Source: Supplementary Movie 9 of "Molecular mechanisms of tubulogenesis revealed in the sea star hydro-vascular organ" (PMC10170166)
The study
The authors use the larva of the sea star Patiria miniata to study how tubes form in an intact animal. Its hydro-vascular organ is built from two epithelial tubes that arise near the tip of the developing gut. They combine live imaging with drug treatments and gene knockouts to ask what cell behaviours and signals build the tubes.

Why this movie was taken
To look closely at the actin of tube epithelial cells in a living animal during tube elongation. No treatment or knockout is stated. Magenta is actin (LifeAct); cyan is nuclei (H2B), a colour key given for a companion movie and taken to apply here. Single panel, filmed live by spinning disk microscopy in agarose at about 22 °C. The printed clock is in hours:minutes and runs from 00:00 to 06:40 over 81 frames, about 5 min apart. Scale bar 10 µm. The orientation of the field, which tube is shown and whether frames are projections are not stated for this movie.

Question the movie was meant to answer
What does the actin of the tube cells look like, particularly at the cell edges, and does it change over several hours?

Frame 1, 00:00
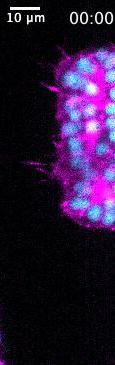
The hydro-vascular organ of the sea star larva is a pair of epithelial tubes growing out beside the tip of the gut, and this wall of packed cells is the outer side of one. A wider companion movie of the same recording shows that the lower end is the tube's free end, with the gut on the far side. In such a tube, the apical cell faces normally surround the lumen, while the basal faces meet the fluid and matrix of the blastocoel, the larval body cavity. Elongation in this organ is thought to combine cell migration with division, so actin at the basal edge could help cells sense, grip or pull on their surroundings. H2B marks the nuclei and LifeAct the filamentous actin, so the movie can test whether that edge is quiet or protrusive over hours.

At the start it is already protrusive. Several cells extend thin, filopodium-like actin spikes from the outer surface, the longest about 10 µm, roughly twice a nuclear width. They occur at separate sites rather than only at the free end. Actin is densest inside the tissue, between the outer nuclei and those deeper in, probably the apical cortex around a narrow lumen, although overlapping cells could also brighten it. Outside, the space is nearly empty, with only a trace of a labelled cell at the edge of the field, consistent with open blastocoel. One frame cannot show whether the spikes are growing, retracting or anchored.

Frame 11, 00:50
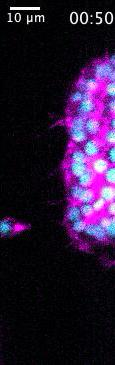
The tube cells keep remodelling the actin at their basal edge, so most of the spikes noted earlier are short-lived probes rather than fixed fibres. Most shorten or vanish by 00:15-00:25, then by 00:35 two sites extend new ones of about 10-12 µm, which are reduced to a stub and faint traces by 00:50. This turnover within minutes fits filopodia, where actin bundles polymerise at the tip and are then drawn back or dismantled. They probably sample matrix or neighbouring cells, but no pulling is evident, and some could simply have left the focal plane.

The outer space is now clearly inhabited: an elongated actin-rich cell process appears below the tube's free end from 00:25, and by 00:50 a separate nucleated cell points a tapered, actin-rich protrusion toward the tube. These are probably migratory mesenchyme cells; this species has an immune-like mesenchyme population (PMC10396339).

The wall's nuclei also move 5-7 µm toward the free end. Drift of the larva does not explain this, because the gut beside the tube, seen in the companion movie, stays within about 1 µm. The tube cells are therefore probably advancing together as the tube elongates.

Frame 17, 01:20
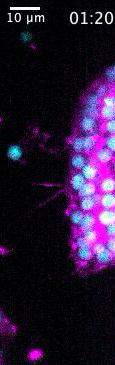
The tube cells now keep some basal probes longer and rebuild them at a used site. At the midwall site that bore one of the 00:35 spikes, a short spike present by 01:00 gives way by 01:05 to two diverging ones, one faintly reaching about 20 µm. The pair stays there through 01:20, each then about 10-12 µm long. Persistence suggests stabilised actin bundles, perhaps held by adhesion to matrix, but the wall does not visibly bulge toward them.

At the tube's free end, cells spread a broader actin-rich edge with a pointed tip between 01:00 and 01:15, which is blunter by 01:20. It is probably a lamella-like basal protrusion of the tube cells, since no separate nucleus lies at that edge even in the wider view.

The tapered mesenchyme cell loses its pointed arm and slips along the edge of the field, its nucleus last seen at 01:05. By 01:20 another nucleus sits about 17 µm from the wall, with wispy actin between them; contact is unresolved. The inner actin band persists. The wall shifts about 6 µm toward the free end, but the gut now moves the same way, so only part of this is the tube's own advance.

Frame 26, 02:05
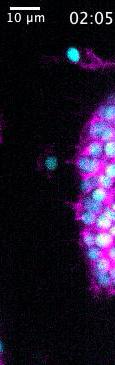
The tube cells now appear to engage a mesenchyme cell directly, which gives their basal protrusions a plausible target. Around 01:35-01:40 a nucleated cell approaches the corner of the tube's free end, which extends a thin actin process toward it. A strand spans the gap by 01:45, thickens by 01:50 into a continuous bridge between that cell's tapered arm and the corner, and still reaches the corner at 01:55, drawn out as the cell body moves away. Actin is drawn to a point there, suggesting adhesion and perhaps tension, although overlap in depth could mimic contact. By 02:00 the bridge is gone and the nucleus has moved on past the tube's end, so any attachment lasted only about 10-15 minutes.

The midwall pair of spikes is already lost by 01:25, so it lasted less than 25 minutes. A new spike stands at the same wall site by 01:55 and is shorter at 02:05, so this region probably re-forms probes repeatedly.

Other mesenchyme cells also remodel: one beside the wall changes from elongated to compact, and another runs about 22 µm in 10 minutes past the tube's upper end, carrying a forked process. The tube and gut shift together here, but the free end still gains several micrometres on the gut.

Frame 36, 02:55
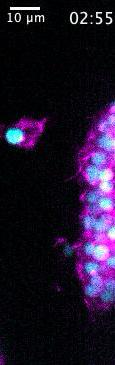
The mesenchyme cells around the tube are actively crawling, and their actin shows how. One enters the blastocoel space opposite the upper wall with its actin leading and its nucleus behind. By 02:40 it spreads a thin, fan-like front toward the tube, which condenses by 02:45 into one dense, pointed arm and by 02:55 into a more compact body. The nucleus barely advances after 02:40, so this is probably protrusion and retraction without sustained traction; the tip remains about 14 µm from the wall. Another moves past the tube's upper end at roughly 0.5 µm/min, pausing and briefly reversing on the way.

A dimmer cell, probably partly out of focus, appears beside the lower wall at 02:40 and moves along it toward the free end, covering about 12 µm by 02:55 at just under 1 µm/min. It keeps within a few micrometres of the basal surface, with faint actin between them, so it may be using the tube or its matrix as a track; contact remains unproven.

The tube's stout midwall spikes at 02:15 are lost by 02:30, but a thin upper probe is present at 02:30 and 02:40, and another appears by 02:55. Probing therefore continues without a mesenchyme cell directly touching each spike. The wall itself hardly moves after 02:30, so these cell movements are not drift.

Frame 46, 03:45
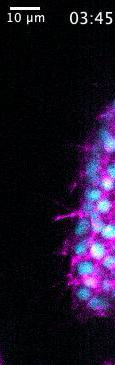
The tube cells renew their basal probing at the favoured midwall site, while a mesenchyme cell travels along their surface. A stout actin protrusion at that site at 03:20 is clearly forked by 03:25, splays into fainter, finer strands by 03:35, and is a single spike about 10 µm long by 03:45. Allowing for the wall's movement, this is the site that bore spikes before 02:20, so one patch of basal cortex probably keeps rebuilding actin bundles. Other wall cells extend shorter probes, and the upper end puts out a thick one at 03:15-03:20. No mesenchyme cell visibly meets the midwall tip and the wall does not bulge there, so sensing or matrix adhesion is more plausible than strong pulling.

The dim mesenchyme cell beside the lower wall continues toward the free end and fades at its corner after 03:20, having covered about 30 µm in 40 minutes while the wall hardly moved. The cell opposite the upper wall has actin around its nucleus at 03:05, then mainly one lobe at 03:10. Its nucleus fades by 03:25, a small bright one with little actin shows at 03:30, and nothing remains by 03:35; it probably left the focal plane without reaching the tube.

By 03:35 another bright nucleus lies at the free end beside a long actin process, which is gone by 03:45. The companion movie shows this cell arriving from the gut-facing side, so it is probably also mesenchyme.

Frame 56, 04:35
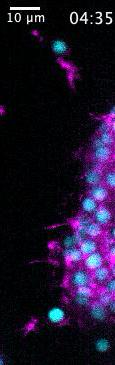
A mesenchyme cell appears to use the tube's basal surface as a path. Its bright nucleus, already at the free end, moves round it between 04:00 and 04:10, slows until 04:25, then jumps about 10 µm off the surface by 04:30. A tube nucleus is left in place where the two had overlapped, which argues against a tube cell having been extruded there. A dense actin patch lies ahead of the moving nucleus from 04:20 and is 9 µm beyond it by 04:35, suggesting that a protrusion leads and the nucleus follows in a surge. A second mesenchyme cell moves in beyond the upper end at about 1.3 µm/min from 04:30, with an actin arm pointing toward the tube but still over 10 µm away.

The tube cells keep a midwall spike of up to about 10 µm at the same site throughout these 50 minutes, outlasting the earlier pair. Its base is an actin-dense knot, probably a stable anchor in the cortex. A fainter side branch at 04:00 is gone by 04:10. Lower on the wall, protrusions are much briefer: a round actin knob stands out at 04:00-04:05, a branched one reaches about 13 µm at 04:10 and has collapsed by 04:15, and a thin probe is present by 04:35.

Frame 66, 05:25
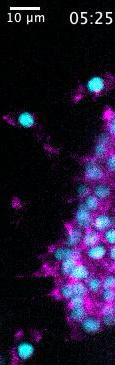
The tube cells trade their long midwall spike for broader, branching protrusions. Only a detached trace of its outer part remains by 04:45, so it held for just over 50 minutes. A stout actin branch at the neighbouring lower site then gives way, by 05:25, to a serrated edge of several short points. The cortex is probably redistributing actin from one long bundle into small lamella-like extensions, although an out-of-focus cell could contribute.

The lower mesenchyme cell follows its leading actin away from the tube, so its stay there was a passing encounter. It rounds up with actin all around the nucleus at 05:00, then re-extends arms by 05:10, as if repolarising.

The upper mesenchyme cell travels roughly 13 µm by 04:45, then lingers past the tube's upper end. At 04:55 an actin strand from that end nearly or fully meets the cell's actin, a possible brief contact. Another cell enters by 04:55, and at 05:00 the two mesenchyme cells reach toward each other. By 05:10 the newcomer extends a 17 µm process whose tip is still about 10 µm from the wall, while a fainter wall spike opposite narrows the gap to a few micrometres. The process then shortens and fades, with no demonstrable contact.

The free end meanwhile gains another 3-4 µm on the gut, so the tube is probably still advancing while its edge remodels.

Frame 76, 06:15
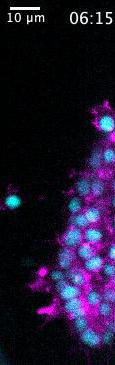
The tube cells and a passing mesenchyme cell now make their most convincing link since the free-end bridge. The mesenchyme cell nearest the upper wall apparently travels about 17 µm by 05:35, roughly along the process it had pointed at the tube, then sends a long actin arm the opposite way. As it lingers, the wall's edge peaks into a dense actin cone at 05:40, and by 05:45 a spike from the cone points toward the cell. A thin strand about 10 µm long spans or nearly spans the gap at 05:55 and 06:00, then is lost by 06:05. The cell is about 8 µm farther from the wall by 06:15. This fits brief filopodial contact or adhesion without capture, though overlap in depth could mimic it. The cone could reflect tension, but it forms before the strand spans the gap, so it may be only the spike's base.

Lower down, the serrated edge broadens into a fan by 05:35, then condenses into branches with dense actin knobs and, by 06:15, a stout horn below them. A dim nucleus outside the wall accompanies the fan and branches from 05:35 and is clear at 06:10, so an out-of-focus mesenchyme cell may own some of this actin.

From 06:10 a round nucleus lies under actin already gathered at the tube's upper end, ringed by spikes at 06:15; it is either a mesenchyme cell on the tube or a tube cell entering focus.

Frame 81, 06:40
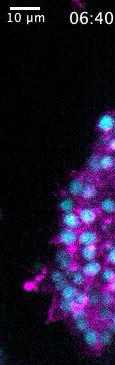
The tube cells are still probing through their basal edge as the movie ends, more than six hours after the first spikes. A midwall spike extends by 06:20, thickens at its base by 06:25, is about 10-13 µm long at 06:30, and is a stub by 06:40. This cycle fits rapid actin bundle assembly and retraction. The departing mesenchyme cell never reaches it, so direct contact is not needed for a spike to form.

Lower down, the horn thins and dims, while the branch above it condenses into a dense actin knob on a beaded stalk, about 10 µm from the nearest tube nuclei. The dim nucleus stays beside this branch, keeping open the possibility that an out-of-focus mesenchyme cell supplies it.

The cell at the tube's upper end stays in place as its spiky actin becomes a rounded rim and then a close, smoother cap. It has probably settled on the tube or belongs to it, although neither is proven.

By now the free end has advanced about 40 µm through the field, while the gut beside it has shifted only about 8-10 µm. The tube has therefore extended past the gut by roughly 30 µm, too far for drift. Nothing here shows whether the spikes helped: the wall is not visibly pulled toward any of them.

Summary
The tube cells of the hydro-vascular organ keep a dense inner actin band, probably at their apical side, while their basal edge probes the blastocoel with changing actin protrusions. Spikes are present at 00:00. Most are lost by 00:25 and new ones form by 00:35. A midwall pair lasts 15-25 minutes (01:05-01:20, gone by 01:25), and a later spike at that site holds for just over 50 minutes (about 03:45-04:40). This range suggests that bundles are sometimes stabilised, probably by adhesion. From 05:25 the lower wall carries a serrated, branching edge, which forms a fan by 05:35 and then condenses into a horn and a knobbed stalk by 06:40, though an outside cell with a dim nucleus may contribute some of that actin.

Nucleated cells, probably mesenchyme, crawl through the surrounding space behind leading actin, and one moves about 30 µm along the basal surface between 02:40 and 03:20. They appear to link with the tube briefly at 01:45-01:55 and 05:55-06:00, then separate.

Meanwhile the tube advances. Its free end moves about 40 µm, whereas the gut beside it, visible in a wider companion movie of the same recording, moves about 8-10 µm. Nuclei in the upper wall also move about 30 µm, so the cells travel together, with the free end leading.

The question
The movie answers this partly. It clearly shows that the outer, probably basal, edge is protrusive throughout: thin filopodium-like spikes at 00:00, a diverging pair at 01:20, a single spike of about 10 µm at 03:45, short serrated points at 05:25, and thicker branches at 06:40. Individual protrusions change within minutes, and later ones include broader forms, but this is not a proven developmental transition because the plane also changes. Inner actin dims by about half between 01:40 and 06:40, but the nuclear and basal signals also fall, so bleaching or focus could explain much of this. The tube elongates past the gut while its edge is protrusive, but with no treatment here the movie cannot show whether the protrusions drive elongation.

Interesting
1. Midwall spikes recur at one site. Followed with the wall's movement, spikes at 00:35, 01:05, 01:55 and 03:25-04:40 fall within about 3 µm of each other, and the longest-lived has an actin-dense knot at its base. A cortical patch may stay primed for actin assembly. Confidence is moderate; that it is one cell is less certain. Mosaic LifeAct labelling with a membrane marker and cell tracking would test this.

2. Tube and mesenchyme protrusions align and briefly bridge at 01:45-01:55 and 05:55-06:00, with a possible third contact at the upper end at 04:55. This could be signalling or transient adhesion, though spikes also form without a partner. Confidence in true contact is low to moderate. Two-colour mosaic membranes in fast three-dimensional imaging would test it, and removing mesenchyme cells would show whether probing or elongation depends on them.

3. Late lower-wall protrusions broaden, branch and condense into knobs. This could mark a change from formin-like bundles to Arp2/3-type networks, or a mesenchyme cell lying on the wall, which the accompanying dim nucleus makes plausible. Confidence is low. Mosaic labelling would settle ownership, and acute formin or Arp2/3 inhibition would test the mechanism.

